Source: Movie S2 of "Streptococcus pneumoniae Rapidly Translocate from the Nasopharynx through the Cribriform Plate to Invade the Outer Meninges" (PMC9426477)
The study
The authors put pneumococci or inert microspheres into the noses of mice, ask whether, where and by what route they enter the cranium, and examine how immune cells in the meninges respond.

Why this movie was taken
It is the infected member of a pair; Movie S1 shows an uninfected mouse. An anaesthetised LysM-eGFP mouse was imaged live by two-photon microscopy through the thinned dorsal skull, 10 h after intranasal S. pneumoniae (serotype 2, strain D39). Green: LysM+ cells (myelomonocytic cells, neutrophils brightest). By the paper's matching figure, orange-yellow is blood vessels (injected rhodamine label) and blue is second harmonic signal from skull bone, possibly with furamidine-stained nuclei; the movie caption does not list colours. The bacteria are not labelled. Single panel, z-projection (about 23 µm deep in the matching figure). Thin lines are software cell tracks, coloured by time (blue early, red late). 34 frames, clock 0 to 13 min 12 s, about 24 s apart. Scale bar 100 µm.

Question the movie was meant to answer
After intranasal infection, how are LysM+ cells in the dorsal meninges distributed, do they move, and if so along what kind of paths relative to the blood vessels?

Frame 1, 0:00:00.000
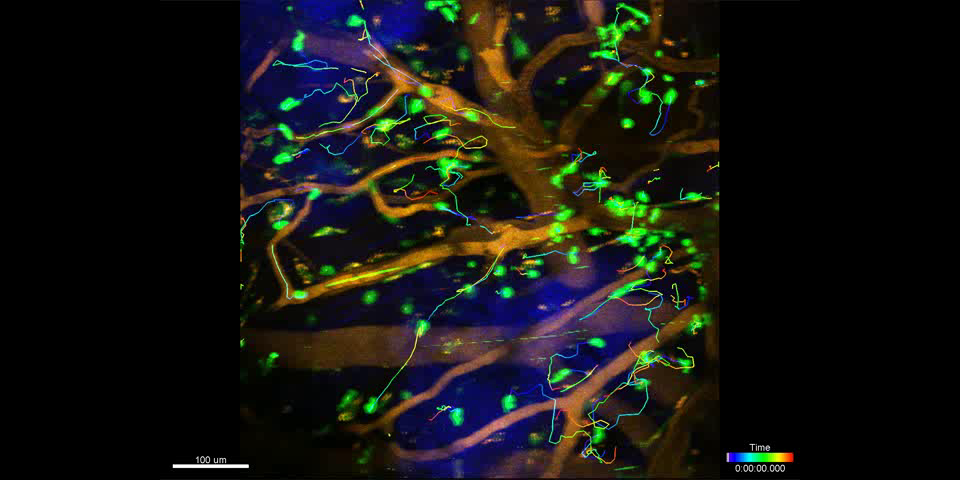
The meninges over the dorsal brain are thin connective membranes crossed by branching blood vessels and patrolled by immune cells. In other work, the healthy meninges hold mostly resident macrophages, while neutrophils and monocytes arrive through the blood or from the adjacent skull marrow (PMC11197483). When alarmed, blood neutrophils slow, roll, stick and crawl along the vessel wall, typically of venules, then squeeze into the tissue and follow chemical cues there. The experiment asks whether LysM+ cells do any of this 10 h after pneumococci enter the nose. The bacteria are unlabelled, so any contact with them cannot be seen.

Myelomonocytic cells are already plentiful. Dozens of bright, compact LysM-eGFP cells, probably mostly neutrophils, lie along the rhodamine-filled vessels and in the tissue between them, with dense groups near the vessel junction and around another branching vessel. Some are rounded and others elongated, as crawling cells often are. Dimmer, irregular cells with mixed signal may be resident macrophages that took up dye.

The tracks cover the whole recording, so they preview movement: some cells will follow vessels in fairly straight paths, while others will turn and loop between them. The projection cannot separate cells inside a vessel from those above or below it, and recruitment can be judged only against the uninfected mouse.

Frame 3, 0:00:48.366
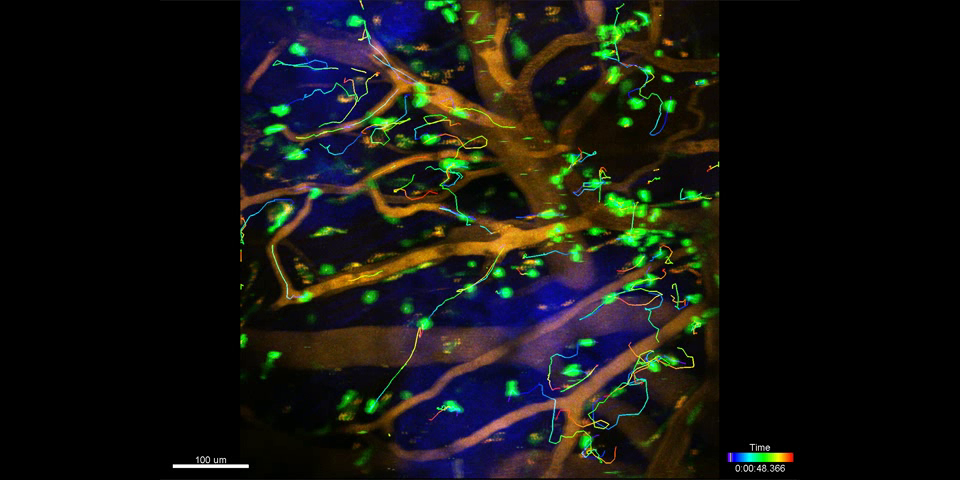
The myelomonocytic cells split into different kinds of behaviour within the first 48 s. Some crawl: one elongated LysM+ cell advances about 35 µm along a thin vessel toward the vessel junction. A second cell stretches out and pulls away from its neighbours at the junction, and others on or between vessels shift roughly 15–20 µm in differing directions. Around 20 µm/min, and up to about 40 for the fastest, suits neutrophils driving themselves by actin-based protrusion, probably gripping endothelium through integrins where they follow vessels.

Short bright dashes inside the larger vessels change from scan to scan. They are probably blood-borne cells passing faster than the scan can draw them, so free flow continues and the crawlers are not simply being carried.

Several rounded cells, and the dense group beside the junction, hardly move overall. They may be firmly adherent, pausing at a local cue, or resident; GFP alone cannot tell.

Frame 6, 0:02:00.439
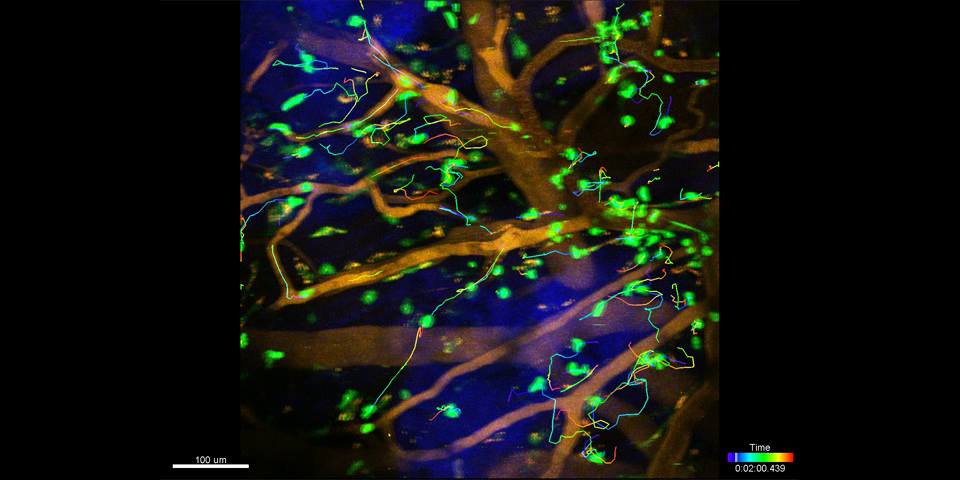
The motile LysM+ cells keep crawling, each on its own heading, which fits local guidance better than one gradient shared across the meninges. One cell between vessels covers about 35 µm in 72 s, nearing the branch beside it, while another stretches out and advances along its long axis. Such elongation behind an active front is typical of crawling neutrophils. At the upper vessel, two neighbours, one over the lumen and one at its edge, shift about 20–25 µm back along it together, while a third crosses its width.

One compact cell hugging a mixed-signal cell, perhaps a resident macrophage, slides round its edge and moves off. That may be brief contact or only overlap in the projection.

The dense group near the junction stays put, as does a branched cell whose fixed outline suits a resident macrophage. New streaks beside the group suggest that blood still flows past, so these cells are probably held by adhesion or confined in tissue rather than stalled by blocked flow.

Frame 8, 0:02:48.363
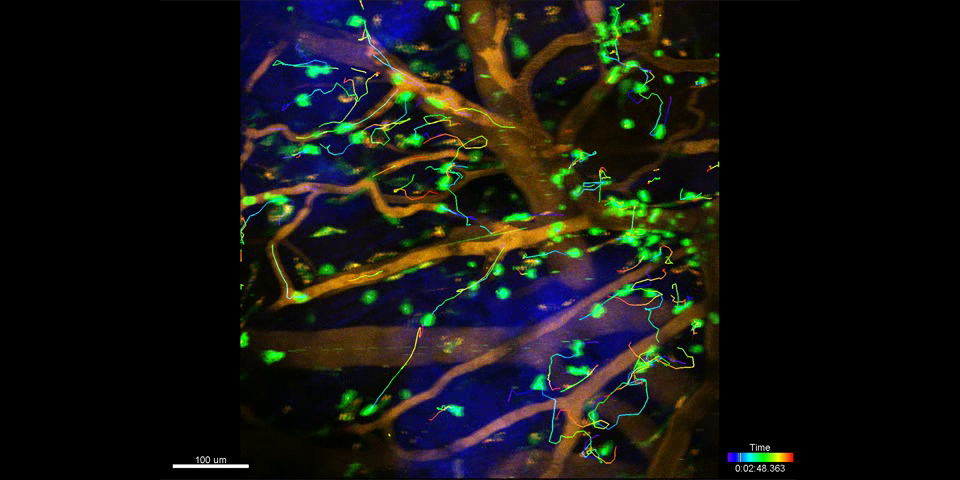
A LysM+ cell seems to have been plugging a narrow vessel, and blood plasma refilled the segment once it moved. At first the elongated cell sits at the end of the dye-filled stretch, with the vessel behind it dark. It advances about 25 µm toward the junction, and by 2:48 it has left that spot and the rhodamine label fills the dark segment. It is probably the cell now some 60 µm further along, though a neighbour brightening there is possible. Such speed would suggest pushing by blood as well as crawling. In other work, neutrophils briefly stall brain capillaries because they are stiff and sticky. A small focus change is less likely, since nearby vessels look the same.

Crawling continues elsewhere: one cell in the upper vessel slips back about 25 µm, stretching along the wall. Between vessels, a previously elongated cell rounds up after a short advance, as neutrophils often do when pausing or turning.

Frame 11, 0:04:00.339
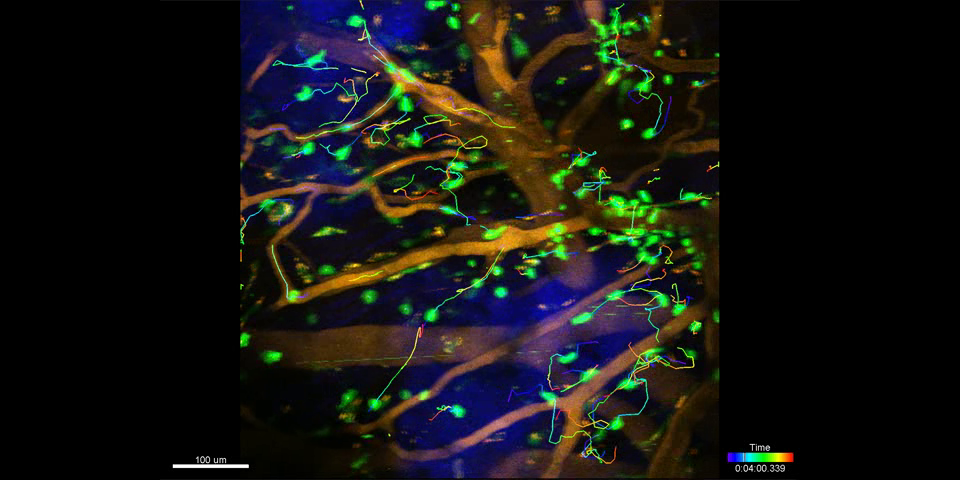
The LysM+ cell that probably plugged the narrow vessel now travels on to where that vessel opens into the upper vessel. It passes a dimmer cell that stays behind, gains about 25 µm by 3:36, then covers some 55 µm in one scan to reach the mouth at 4:00. That jump is too fast for crawling, so blood was probably pushing it toward the branch point.

In the upper vessel, the cell seen slipping back keeps going, about 54 µm in 72 s, until it meets another cell where this branch joins. That is faster than most neutrophil crawling, so rolling or a push from blood may contribute; flow direction there is not shown. Beside the central vessel, an elongated cell bends at 3:12, then follows the vessel's edge away from the dense group, covering 35–40 µm in all. A cell that folds round and re-extends like this is probably turning under its own protrusion, not drifting.

Between the lower vessels, three cells change shape and shift some 15–25 µm on different headings, one reaching a vessel's margin; whether it enters cannot be told. The dense group stays put, while fresh streaks in the wide lower vessel suggest flow continues.

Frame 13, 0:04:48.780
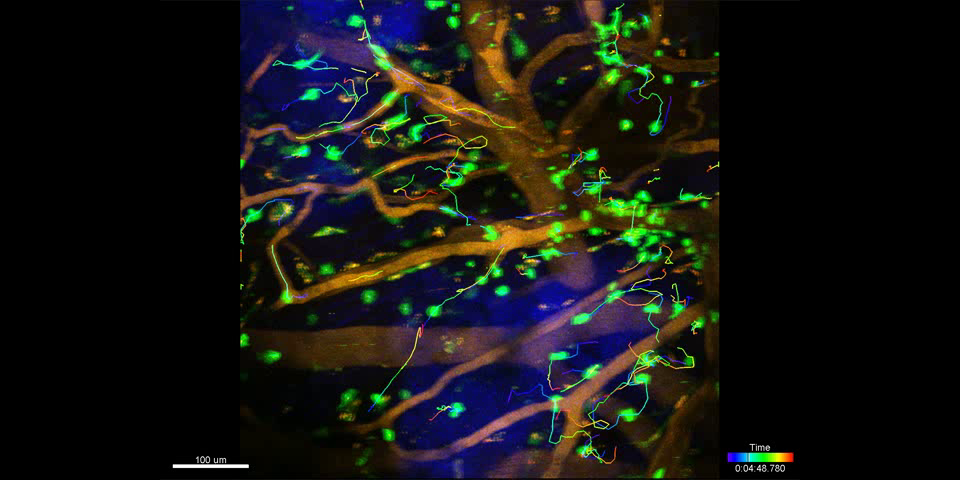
One LysM+ cell reverses at the upper branch point, which needs its own crawling. The cell that had been carried up the side branch turns round at its mouth and heads back down it, about 12 µm by 4:48. If flow there runs toward the branch point, as its ride suggested, it is now crawling against the blood. The two cells that met in the upper vessel instead stay together and continue along it, about 26 and 35 µm in 48 s. Blood in a vessel this wide would carry a free cell out of view almost at once, so the pair are probably still held by the wall, though flow may assist them. Nearby, a cell between vessels turns and stretches some 25 µm.

Two compact cells also turn up between scans, one in the short link between two lower vessels and one along the central vessel near the dense group. The first stays for at least 24 s, having appeared as another cell vanished from the connected vessel about 70 µm away. Probably that cell was released and lodged again, but a fresh arrest from blood or entry into focus would look similar.

A cell beside a mixed-signal, possibly macrophage, cell moves off about 25 µm. The dense group largely holds its place.

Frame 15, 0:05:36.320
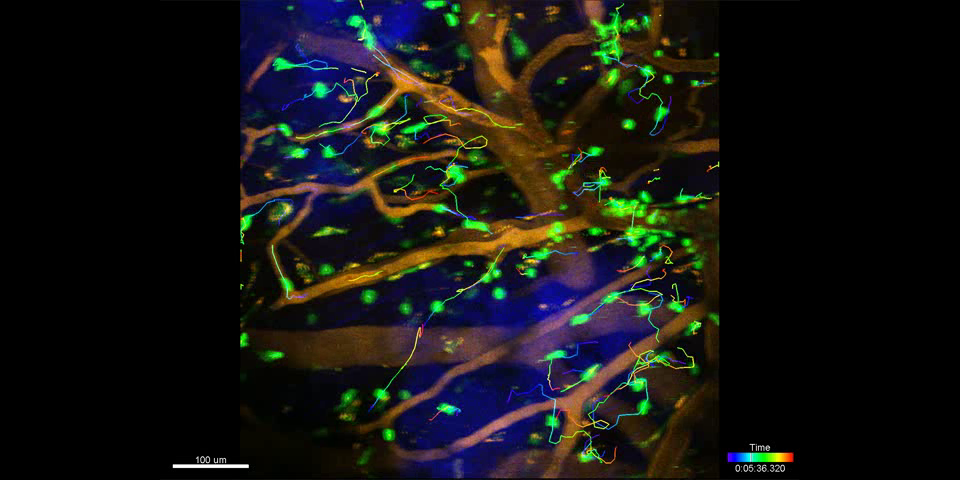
LysM+ cells move in opposite directions within one vessel, so flow alone cannot be steering them all. In the upper side branch, the cell that turned back at its mouth continues about 25 µm away from the branch point. Two more cells appear further along the same branch at 5:12. One is gone by 5:36, while the other has edged roughly 10 µm toward the oncoming cell. The stayer has probably just arrested from the blood and begun to crawl, although shape change could mimic so short a shift.

Between the lower vessels, the cell that had reached a vessel's margin is now on its far side, about 30 µm on. Passing through two vessel walls usually takes neutrophils minutes, so it more likely crawled over or beneath the vessel than through it.

The pair in the upper vessel moves another 30 µm or so to meet a rounded cell ahead. A brief streak along the central vessel again suggests flowing blood, while the dense group holds its place.

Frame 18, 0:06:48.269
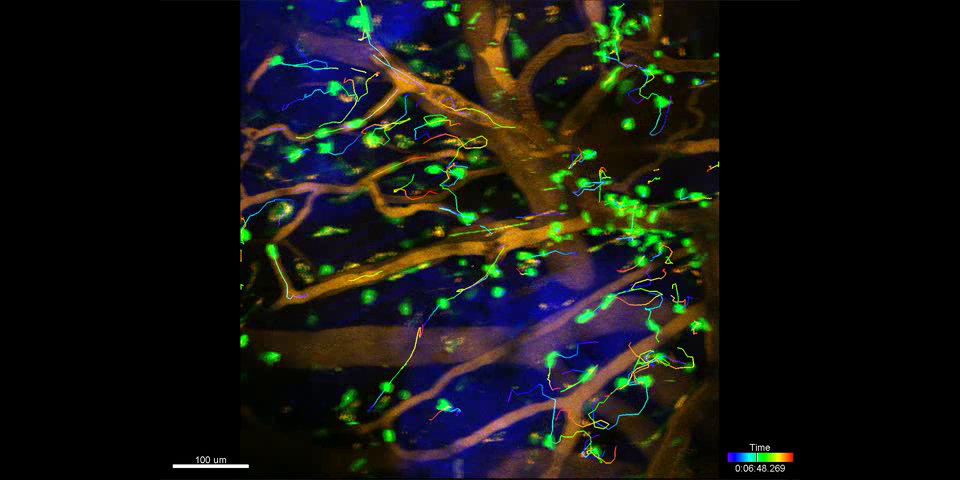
The blood keeps delivering LysM+ cells past those already crawling in the meninges, and some arrivals probably slow at the wall without settling. At 6:24 two compact ovals show in the thin diagonal vessel and one at the end of the upper vessel; all are gone by 6:48. They are rounder than the usual streaks, so they were probably rolling or briefly tethered, although one moving cell caught at two depths could look like a pair.

The compact cell that had lingered at the foot of a thin vessel, where it joins the end of the central one, now sets off: it travels about 48 µm up that vessel in 72 s, staying compact. Some 40 µm/min suits fast crawling; whether flow helps is not shown. In the upper side branch the departing cell continues another 30 µm.

Between vessels, one cell elongates and advances about 30 µm toward the lower vessel, while a clump beside the central vessels separates into two cells. The upper-vessel cells instead draw into a tight cluster, and the dense group shifts only locally.

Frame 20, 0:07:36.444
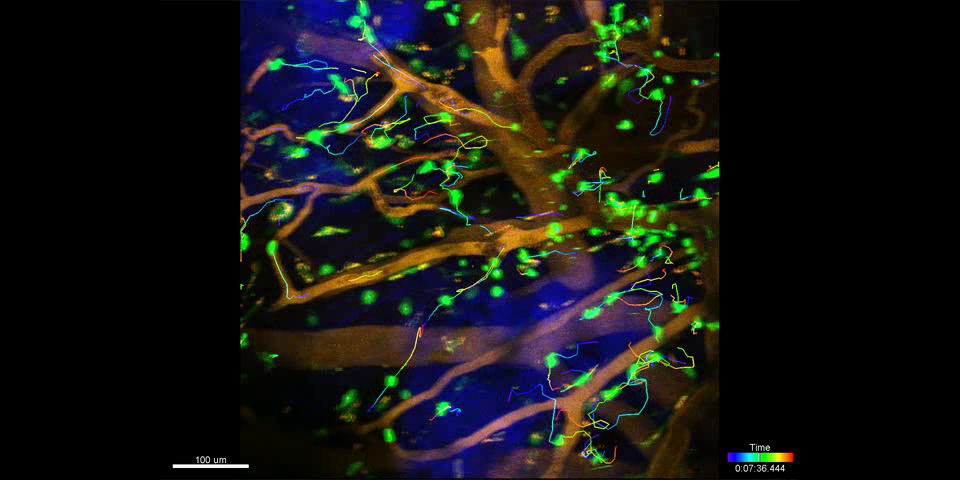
Motile LysM+ cells alternate between travelling and stopping, so the same cell can be a crawler one minute and held the next. The cell that had raced up the thin vessel now barely moves, perhaps caught by firmer adhesion or a tighter fit. Conversely, the cluster in the upper vessel loosens into about three cells, so that contact was temporary. Another cell reverses beside the central vessel: it first stretches, then shortens some 30 µm away in the space between vessels, as a cell hauling its rear after its front would.

In the upper side branch, the follower keeps close to its earlier pace, about 18 µm in 48 s. A cell from the space below closes on the same vessel and seems to overlap the one ahead, though the projection cannot show whether they touch.

A compact cell appears where the upper vessel meets the large one, close to an earlier brief arrival. It has probably just arrested from blood, and its track starts here. The dense group still holds.

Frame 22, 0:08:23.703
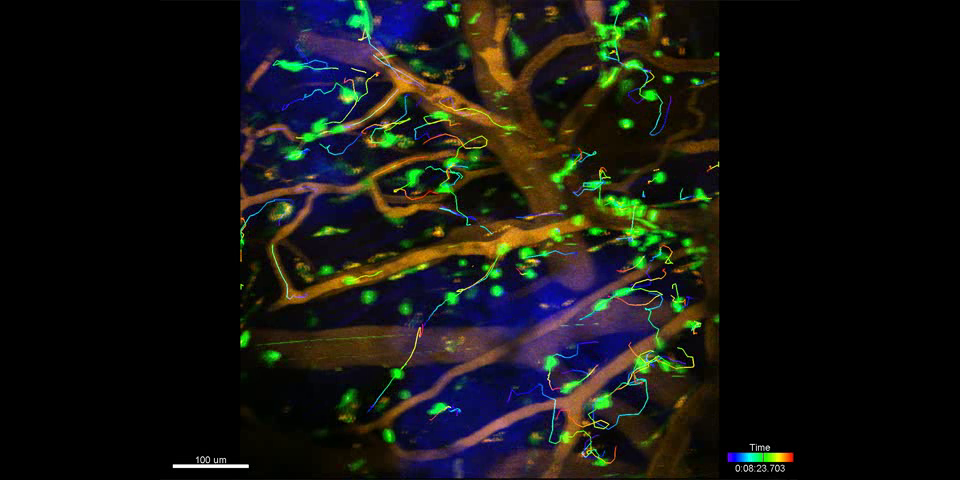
A LysM+ cell that had stopped in the thin vessel lets go, showing that arrest here can be reversed by blood flow. At 8:00 LysM-eGFP stretches down that vessel and continues as a string of spots into the wider central vessel. By 8:23 the thin vessel is empty and one compact cell sits in the wider one, about 150 µm along the path. Most likely a single cell was rolling or swept along and was caught at successive depths, then slowed again at the wall; several cells passing through is possible. It retraced its climb, so unless flow reversed it had crawled upstream. In flow chambers, neutrophils usually do this only when the integrin Mac-1 is blocked (PMC10651737), so flow may have been weak here or the cell a LysM+ monocyte.

Along the central vessel, another cell moves some 25 µm up the mouth of a small side branch and over the dye-filled lumen by 8:23, probably entering the blood.

In the tissue, one elongated cell shifts about 20 µm and rounds up against a mixed-signal cell, perhaps a macrophage. The overlapping pair at the upper side branch separates, so any contact was brief.

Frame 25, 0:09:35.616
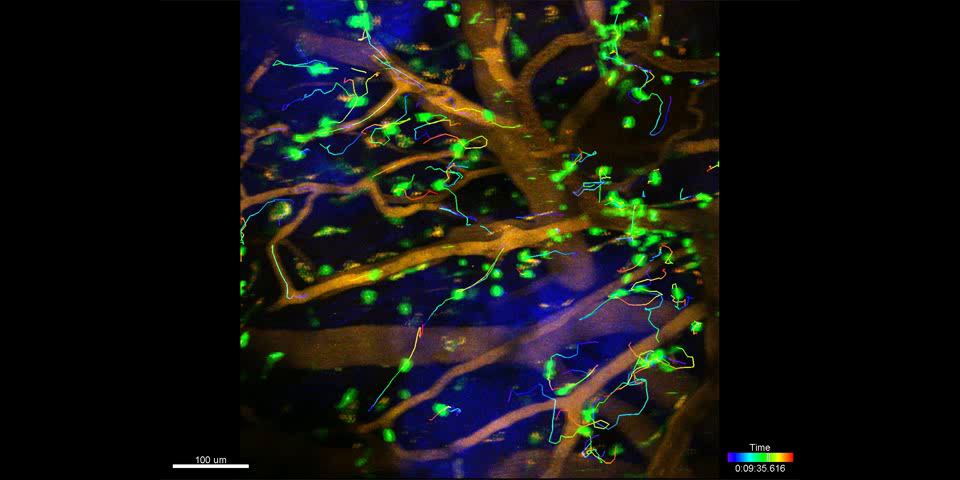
LysM+ cells show two ways of using vessels here: being carried and held, and crawling. The cell released from the thin vessel first goes another 40 µm or so along the central vessel in 24 s, too fast for ordinary crawling, so flow was probably rolling it. It then stays near that spot, slipping back about 10 µm over 48 s, as if firmer adhesion had stopped it and crawling had begun. The cell that arrived where the upper vessel meets the large one instead advances steadily, about 33 µm in 72 s, up the upper vessel, as integrin-dependent crawling would after arrest.

Two compact cells further along the central vessel vanish within one scan. One is the cell that had just come up the side branch, so the blood probably took it away; in inflamed brain, neutrophils have been seen returning from tissue to blood (PMC7753044), but this one may have stayed inside a branch throughout.

Between vessels, one curved cell stretches, then shortens about 20 µm away, while another, near the upper vessel, covers a similar distance. The dense group still shifts only locally, so nearby motility has not dispersed it.

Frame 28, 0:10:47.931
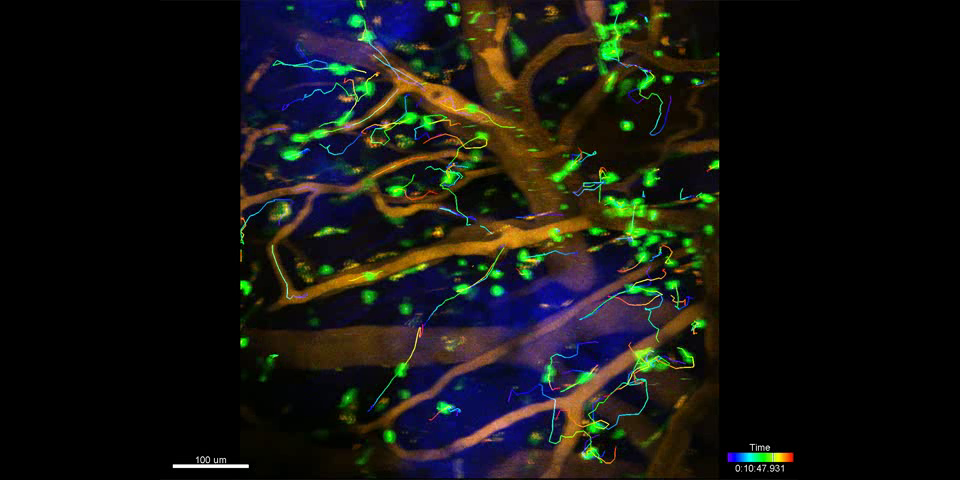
Motile LysM+ cells meet and part without stopping each other. Between the upper vessels, one crawls about 30 µm into a neighbour, forms a single elongated mass with it at 10:23, and is separate again by 10:47. Such brief contacts argue against stable clustering here, although overlap at different depths could look similar. Other cells keep to their own headings: one advances about 30 µm along its long axis, another covers some 35 µm toward the large vessel, and one leaves a mixed-signal cell, perhaps a macrophage, by about 20 µm.

Vessel-associated cells differ mainly in adhesion. The cell arrested earlier in the central vessel elongates briefly but stays within about 10 µm, so it is probably firmly attached and has barely begun to crawl. The cell in the upper vessel keeps its steady pace, about 24 µm in 72 s. In the side branch, two cells hold while a third stretches away along the vessel's edge.

Intermittent streaks in the large vessels suggest flow continues, and the dense group still holds.

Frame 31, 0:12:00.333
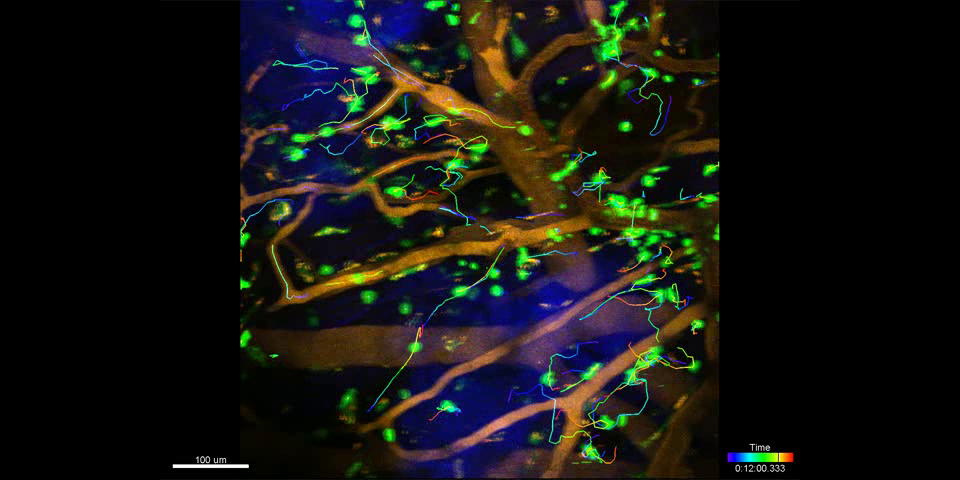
The meninges still show LysM+ cells being held, crawling and passing by in flow. A compact cell appears at 12:00 where the upper vessel meets the large one, close to where cells showed at 2:00 and 6:24 and where one arrested at 7:12. Local endothelium there may be especially adhesive, or the branch geometry may slow cells, but a single scan cannot exclude a passing cell. The earlier arrival now pauses for 48 s, then advances about 16 µm. The cell held in the central vessel creeps some 15 µm back along it, against the direction in which it was swept, so it is crawling on its adhesions rather than being pushed.

In the tissue, two cells converge near the upper side branch, one travelling about 35 µm, and overlap by 11:35. Another moves some 29 µm off that branch toward them; a shared local cue is possible. Further down, a cell cuts straight across a wide vessel for about 35 µm, so that vessel is not guiding it.

Transient streaks suggest continuing blood flow, while the dense group holds.

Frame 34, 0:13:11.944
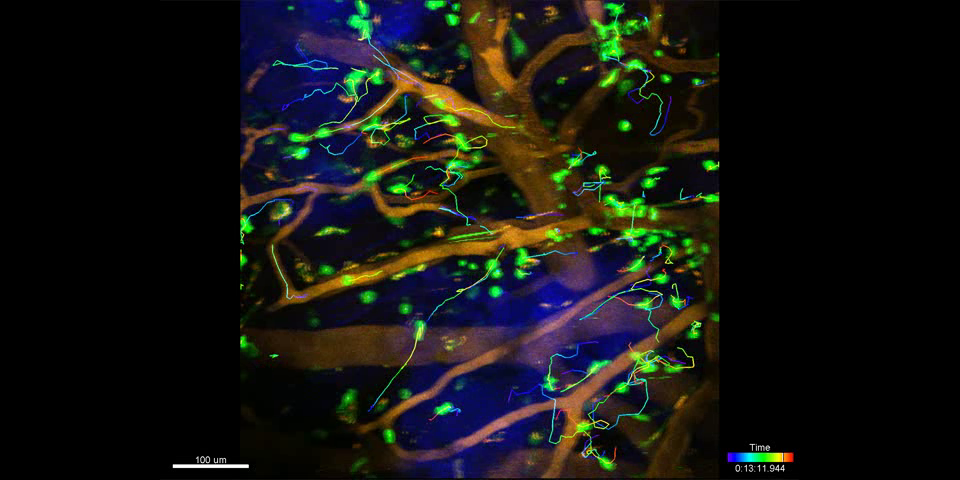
LysM+ cells end the recording nearly as mobile as they began, so little here suggests they are settling. The compact cell where the upper vessel meets the large one is gone by 12:24, so it was passing or briefly tethered; cells seem to slow at that site repeatedly, but few stay. In the central vessel, the held cell creeps another 15 µm, still against the direction in which it was swept. A row of spots at 12:48 and fresh streaks in several vessels again suggest cells carried by blood.

In the tissue, one cell stretches and travels about 55 µm in 72 s, along the line that an earlier cell took to the central vessel and past rounded neighbours that stay put. Cells in the same surroundings therefore differ in activation, adhesion or path. The cell crossing the wide vessel advances 20–25 µm to its far edge, then stops. Near the lower branch, two neighbours part, one moving some 30 µm onto the vessel, arguing against one shared gradient.

The dense group still holds. Overall, crawling follows, crosses and loops between vessels; whether infection causes this requires the uninfected mouse.

